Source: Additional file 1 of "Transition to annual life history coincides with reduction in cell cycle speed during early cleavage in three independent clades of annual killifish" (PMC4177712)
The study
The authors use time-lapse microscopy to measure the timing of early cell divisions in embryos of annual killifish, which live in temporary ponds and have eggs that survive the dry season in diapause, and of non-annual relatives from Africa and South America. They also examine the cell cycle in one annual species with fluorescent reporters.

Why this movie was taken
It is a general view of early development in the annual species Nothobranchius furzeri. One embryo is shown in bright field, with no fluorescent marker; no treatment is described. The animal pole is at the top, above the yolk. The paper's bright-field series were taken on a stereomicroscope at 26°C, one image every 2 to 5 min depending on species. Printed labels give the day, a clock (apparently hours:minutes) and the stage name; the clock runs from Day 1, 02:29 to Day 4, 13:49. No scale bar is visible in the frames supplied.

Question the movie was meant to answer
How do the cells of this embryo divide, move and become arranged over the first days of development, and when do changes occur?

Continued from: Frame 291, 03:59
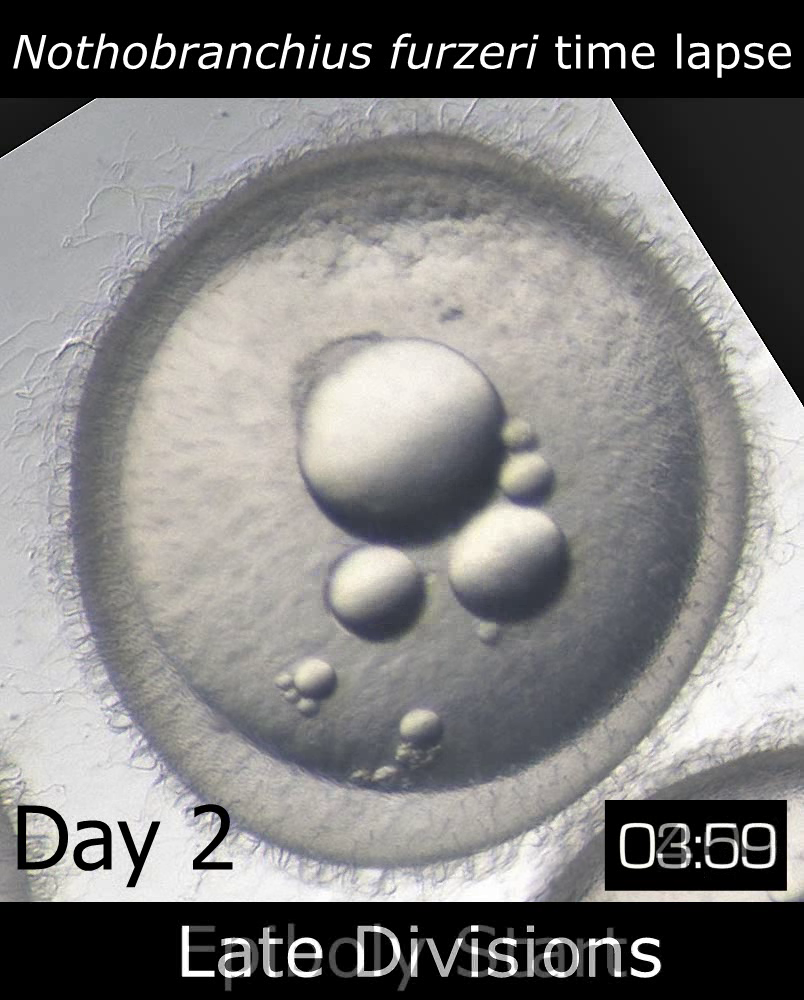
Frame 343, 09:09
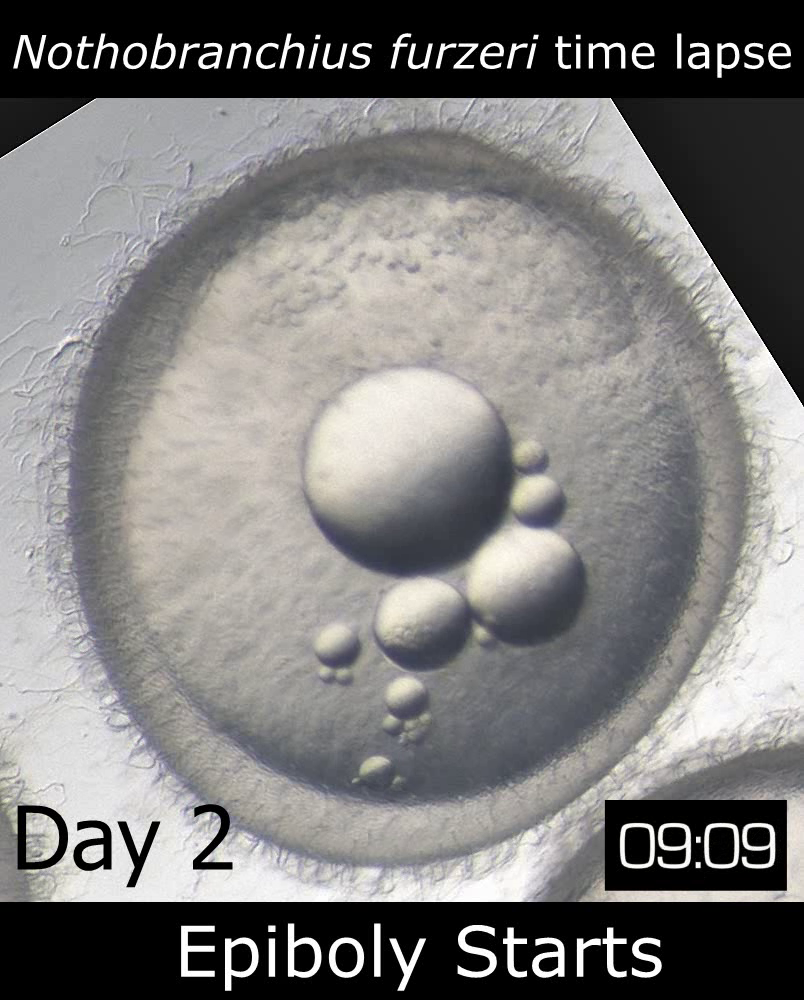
The embryo is entering early epiboly: its low cap is beginning to extend as a thinner sheet over the yolk. The dense shoulder at the animal pole fades, small rounded cells become distinct farther down the yolk, and by 08:09–09:09 a faint curved boundary lies along one flank. In other teleosts, microtubules and actomyosin in the yolk syncytial layer pull the attached enveloping layer vegetally while deep cells thin out beneath it. The rounded cells are probably deep cells under a transparent envelope, but the layers cannot be separated here. The advance is slow, and some is probably tilting toward the viewer, since the largest droplet also shifts vegetally. The cells remain grouped, so dispersion is not established.

The dark outline beside the largest droplet fades by 05:49, perhaps as a cortical fold relaxes. Large droplets shift vegetally while the small vegetal clusters move toward them, supporting buoyancy or flow in addition to any tilting. One cluster has fewer small droplets, probably through fusion or overlap.

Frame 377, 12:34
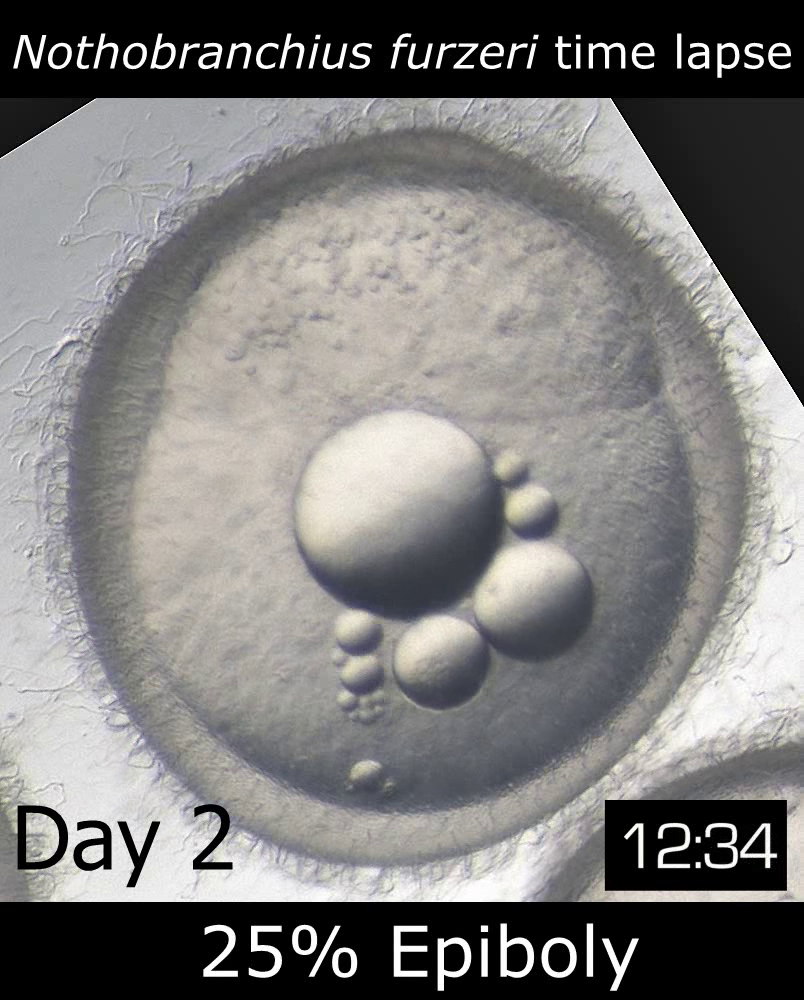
The embryo is in epiboly, with a coherent cell sheet now covering the upper yolk. By 09:49–10:19 its lower edge is distinct on both flanks, and by 10:59 it crosses the yolk face just above the largest lipid droplet, so the faint boundary at 09:09 was probably this margin. It sits lower again at 12:34, in line with the 25% label. In other teleosts the yolk syncytial layer pulls the attached enveloping layer vegetally. The slight indentation where the margin meets the yolk fits tension there, perhaps from actomyosin. The largest droplet shifts vegetally by a similar amount, so tilting may contribute and no speed can be read.

Rounded cells behind the margin, probably deep cells, become more widely spaced, with a few standing apart. This could be the onset of dispersion, but individual migration is not established.

In the yolk, two small lipid clusters meet and stack without clearly fusing. A tiny droplet between two larger ones disappears by about 10:19, through fusion or overlap.

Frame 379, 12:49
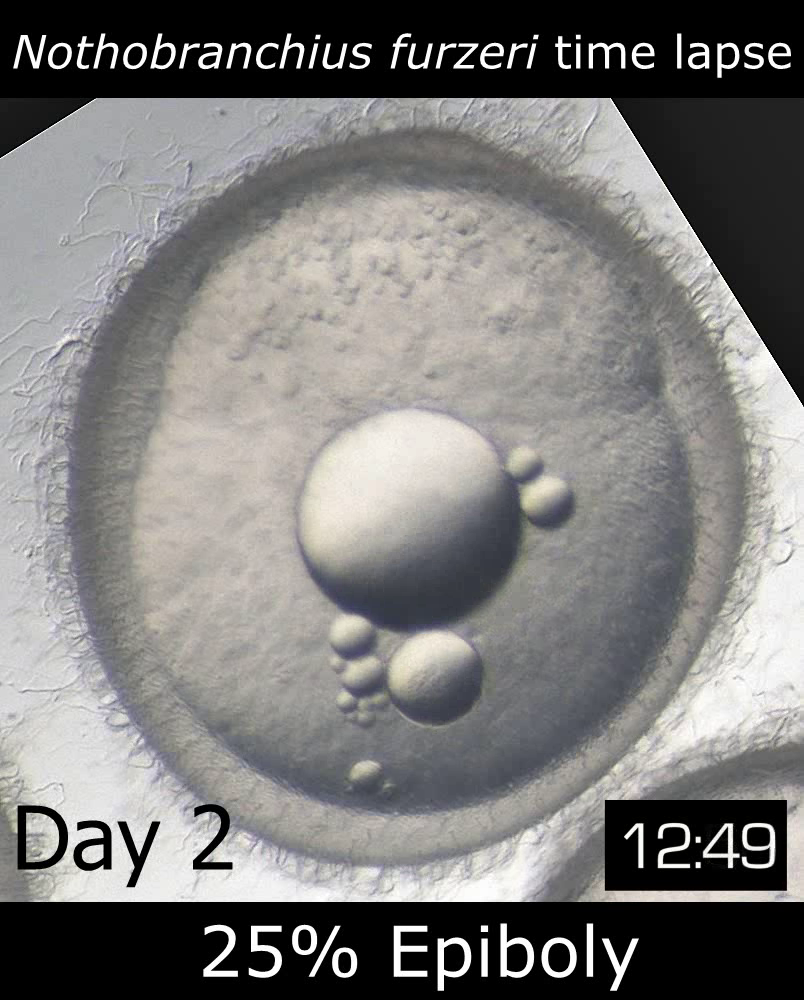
The yolk cell's two largest touching lipid droplets have fused. The second-largest, which was pressed against the biggest at 12:34, is gone by 12:49, and the biggest is about 6% wider, matching the 6% expected if their volumes combined. It has also shifted toward its lost neighbour's place, which argues against that droplet simply drifting out of view. The pair had been in contact for some time, so the slow step was probably drainage of the cytoplasmic film between them; once their monolayers joined, surface tension would quickly round the product. The small droplets beside it moved outward and the remaining medium one vegetally, probably displaced as it rounded up. The lipid is redistributed, not visibly consumed.

The embryo remains at early epiboly. Rounded cells, probably deep cells, change spacing slightly near the animal pole, but their paths cannot be followed, so dispersion stays unproven. The margin is fainter near the enlarged droplet, and no clear advance can be read over these fifteen minutes.

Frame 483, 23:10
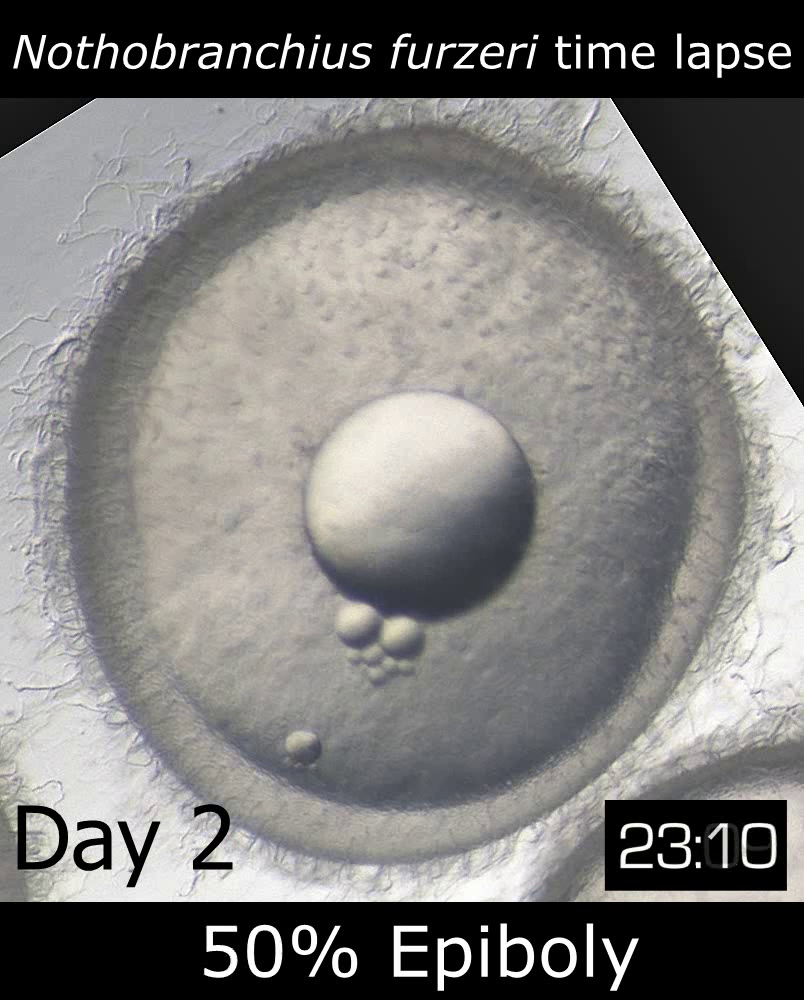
The embryo is advancing to about half epiboly while its deep cells spread apart. The margin's indentation on one flank lies lower at 14:34 and 16:09, after which it blurs, and the label turns to 50% near 19:25. Since the largest lipid droplet barely shifts until after 21:24, this descent is probably real spreading more than tilting.

Rounded cells that were clustered near the animal pole at 12:49 become more evenly scattered singly over the upper yolk. Between about 13:25 and 14:00, half of those that can be followed move more than 1% of the yolk's width relative to their neighbours, in many directions, whereas bare yolk marks almost never do. Stretching of a sheet would carry neighbours together, so this supports individual migration, probably after contact loss beneath the enveloping layer. The cells' identity as deep cells is inferred.

In the yolk, two small droplets fuse by about 14:49, while a medium droplet travels around the largest one. Both rest against it until it absorbs the medium one by 21:59 and the small one by 22:50, widening in two steps by 3% in all, as their volumes predict. Long contact followed by sudden loss suggests slow film drainage, then rapid fusion.

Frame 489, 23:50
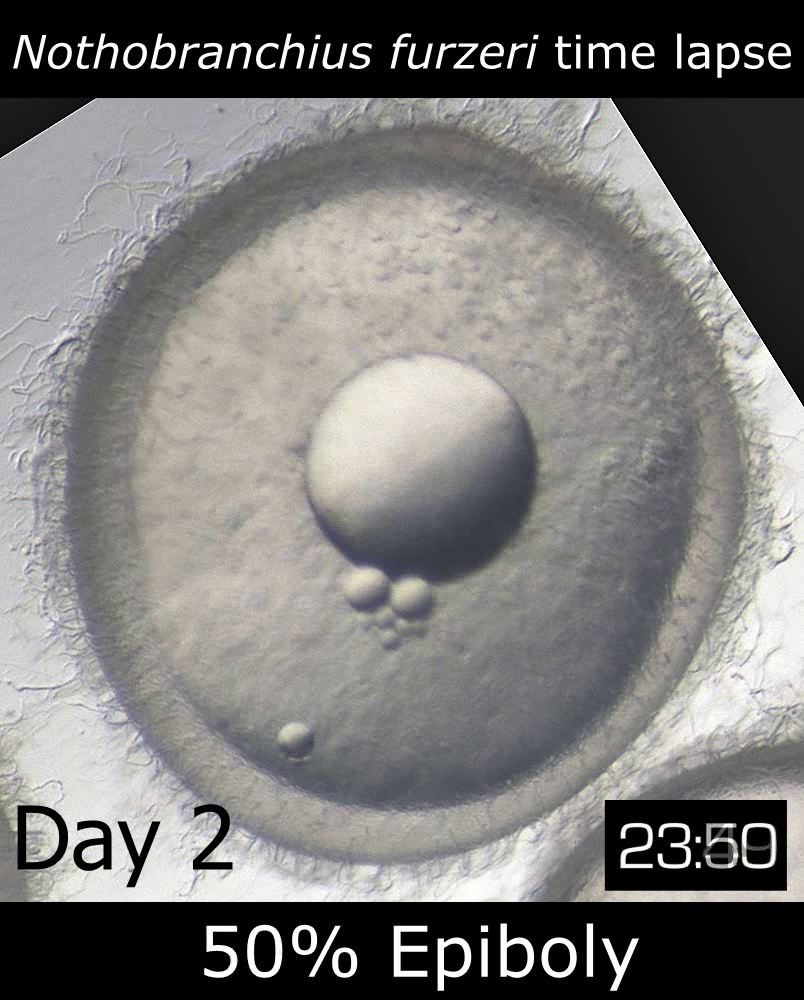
The yolk cell is shifting its whole lipid store toward the animal pole. From 23:10 to 23:50 the largest droplet travels steadily by about a sixth of its width, carrying its attached cluster at nearly the same pace, while the isolated vegetal droplet moves much less. A small dark patch beside the largest droplet hardly moves. If it lies on the yolk surface, the droplets are sliding beneath it, through buoyancy or cytoplasmic flow, rather than the whole yolk rolling.

The two medium droplets stay against the largest one without fusing. Among the smallest, several become fewer and larger by 23:25, probably by fusion, then change little.

The embryo shows no clear epibolic advance. Rounded cells, probably deep cells, stay scattered and change spacing slightly, and relief becomes more distinct on one flank, perhaps cells or the sheet's edge coming into focus. Their paths cannot be followed, so active migration remains unproven.

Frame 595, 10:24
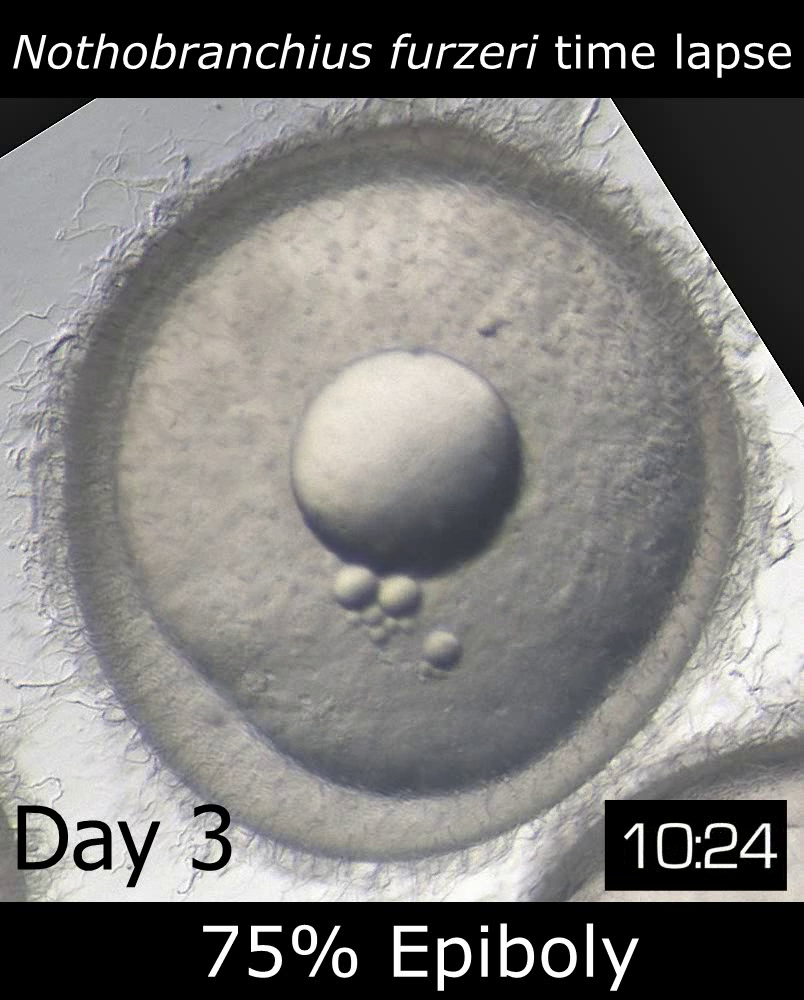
The embryo progresses to about three-quarters epiboly, with its deep cells now thinly dispersed and moving singly. The stage label changes to 75% near 03:45. From about 06:59 one vegetal flank of the yolk flattens, and by 10:24 it meets the rounder yolk above at a distinct corner, which probably marks the descending margin. In other teleosts an actomyosin band in the yolk syncytial layer pulls the enveloping layer vegetally and cinches the yolk there. A cortical contraction unrelated to the margin could also dent it.

Rounded cells, probably deep cells, stand widely spaced over the animal half. Between about 06:00 and 06:35 nearly half of those that can be followed move more than 1% of the yolk's width relative to their neighbours, some toward the animal pole and others sideways or vegetally. Rolling or sheet stretching would move them together, so most of this is probably migration between envelope and yolk, as reported for annual killifish (PMC6842169). A small dark patch, perhaps clumped cells or debris, moves vegetally past them while the largest droplet barely shifts.

The isolated vegetal droplet crosses the yolk and approaches the main cluster, probably by buoyancy or flow. The medium droplets stay attached to the largest one, unfused.

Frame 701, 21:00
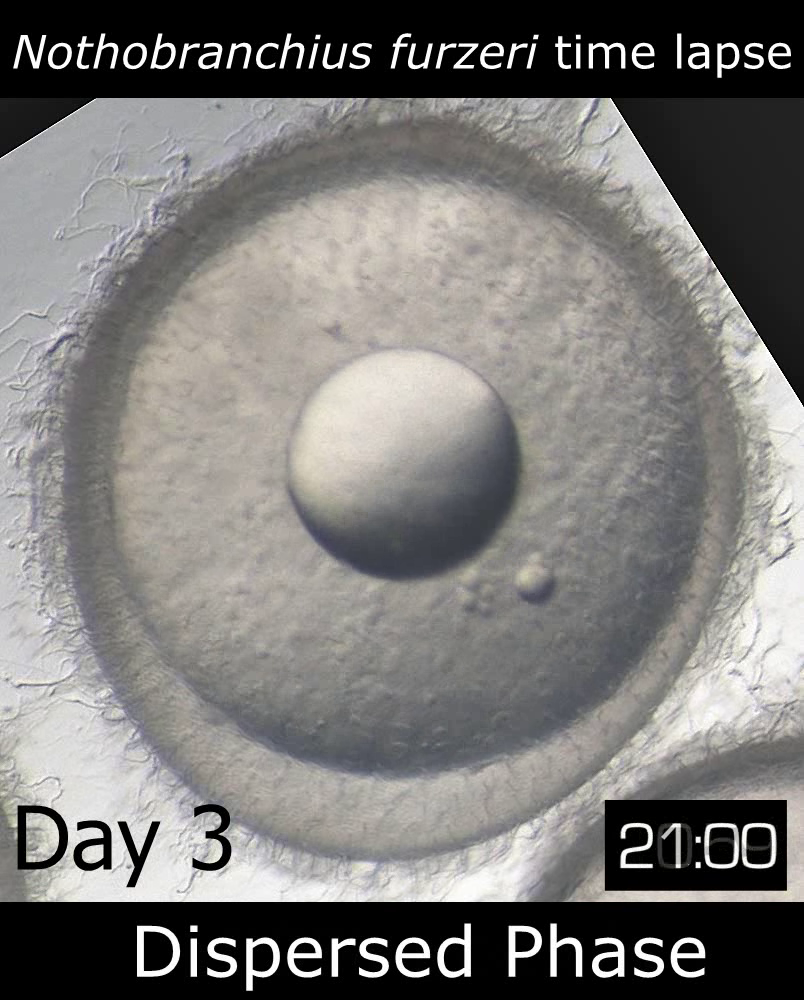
The embryo completes epiboly and enters the dispersed phase. The flank corner seen at 10:24 travels vegetally, lies near the vegetal pole by 15:49 and is gone by 17:24, leaving a smoothly rounded yolk as the label changes to 100%. This steady descent favours the margin over an unrelated contraction. The enveloping layer probably closed there as actomyosin in the yolk syncytial layer tightened like a purse string, though the closure itself is out of view.

Fine bumps now roughen the vegetal yolk too, probably deep cells spread thinly under that envelope. No axis is visible, fitting epiboly uncoupled from axis formation. In annual killifish generally, development can pause here as diapause I; nothing yet shows whether this embryo does.

The largest droplet probably absorbs the two medium ones separately, the first between 15:09 and 15:34 and the second between 15:49 and 16:09. It ends about 1% wider, near the 0.6% their small volumes predict. The isolated droplet moves toward the animal pole, then back, so cytoplasmic flow or yolk-surface contractions must add to buoyancy.

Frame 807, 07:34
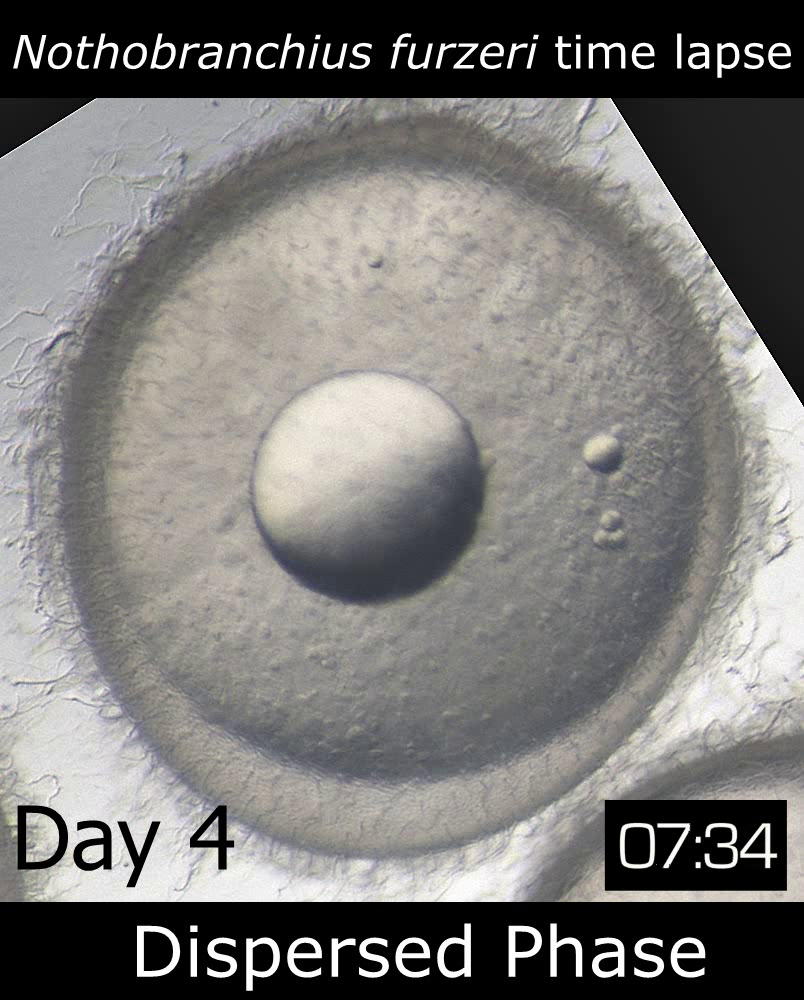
The embryo remains in the dispersed phase: its deep cells stay scattered and no axis or aggregate forms over more than ten hours. Small rounded bumps, probably single deep cells between the enveloping layer and the yolk syncytial layer, become more distinct over the vegetal yolk, and by 07:34 some seem to bead the rim of the largest lipid droplet. Over the vegetal yolk, between a sixth and two-fifths of those that can be followed for 36 minutes move more than 1% of the yolk's width relative to their neighbours, so scattered cells probably keep crawling after epiboly. Divisions cannot be seen. In this phase cells of annual killifish wander even during diapause I, with their cell cycle stopped (PMC6842169), so movement does not tell the two states apart.

The yolk contents keep moving without net direction. Small droplets drift toward the animal pole until about 02:30, then partly return by 07:34. The largest wobbles sideways, then shifts vegetally, while the small dark patch, if it is the same one, moves the opposite way. Opposed movements do not fit rigid rolling alone; shallow cortical contractions or cytoplasmic flow probably contribute. The medium droplet meets the largest near 23:25 and 05:25 and leaves it again, so contact alone does not cause fusion.

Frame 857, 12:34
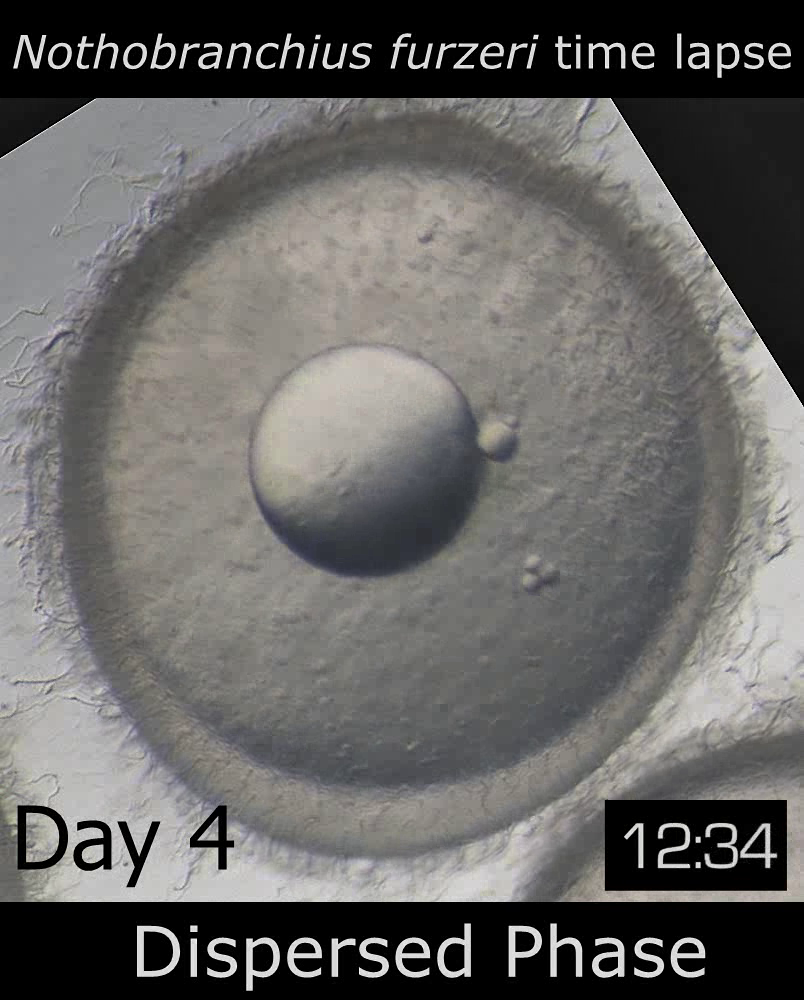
The embryo stays in the dispersed phase, with deep cells still scattered singly and no axis or aggregate forming over these five hours. Small bumps, probably deep cells on the yolk surface, stand out against the face of the largest lipid droplet, and two can be followed from about 11:00 to 12:34. One stays near its place while changing between rounded and elongated shapes; the other stays rounded, moves sideways toward it and ends close beside it. Neighbours that move separately and change shape are probably crawling over the yolk rather than riding on its contents. This fits the random wandering reported for this stage (PMC6842169). The fainter texture at 12:34 comes from the movie fading out, not from cell loss.

The yolk cell gathers its lipid again. The medium droplet travels inward, meets the largest one around 11:25 and is still unfused at 12:34, probably awaiting film drainage. The largest swings vegetally, sideways and then toward the animal pole before nearly settling after 10:59, and the dark patch drifts opposite to the smaller droplets. Cytoplasmic flow or cortical contraction fits this better than rigid rolling. Entry into diapause I remains unproven.

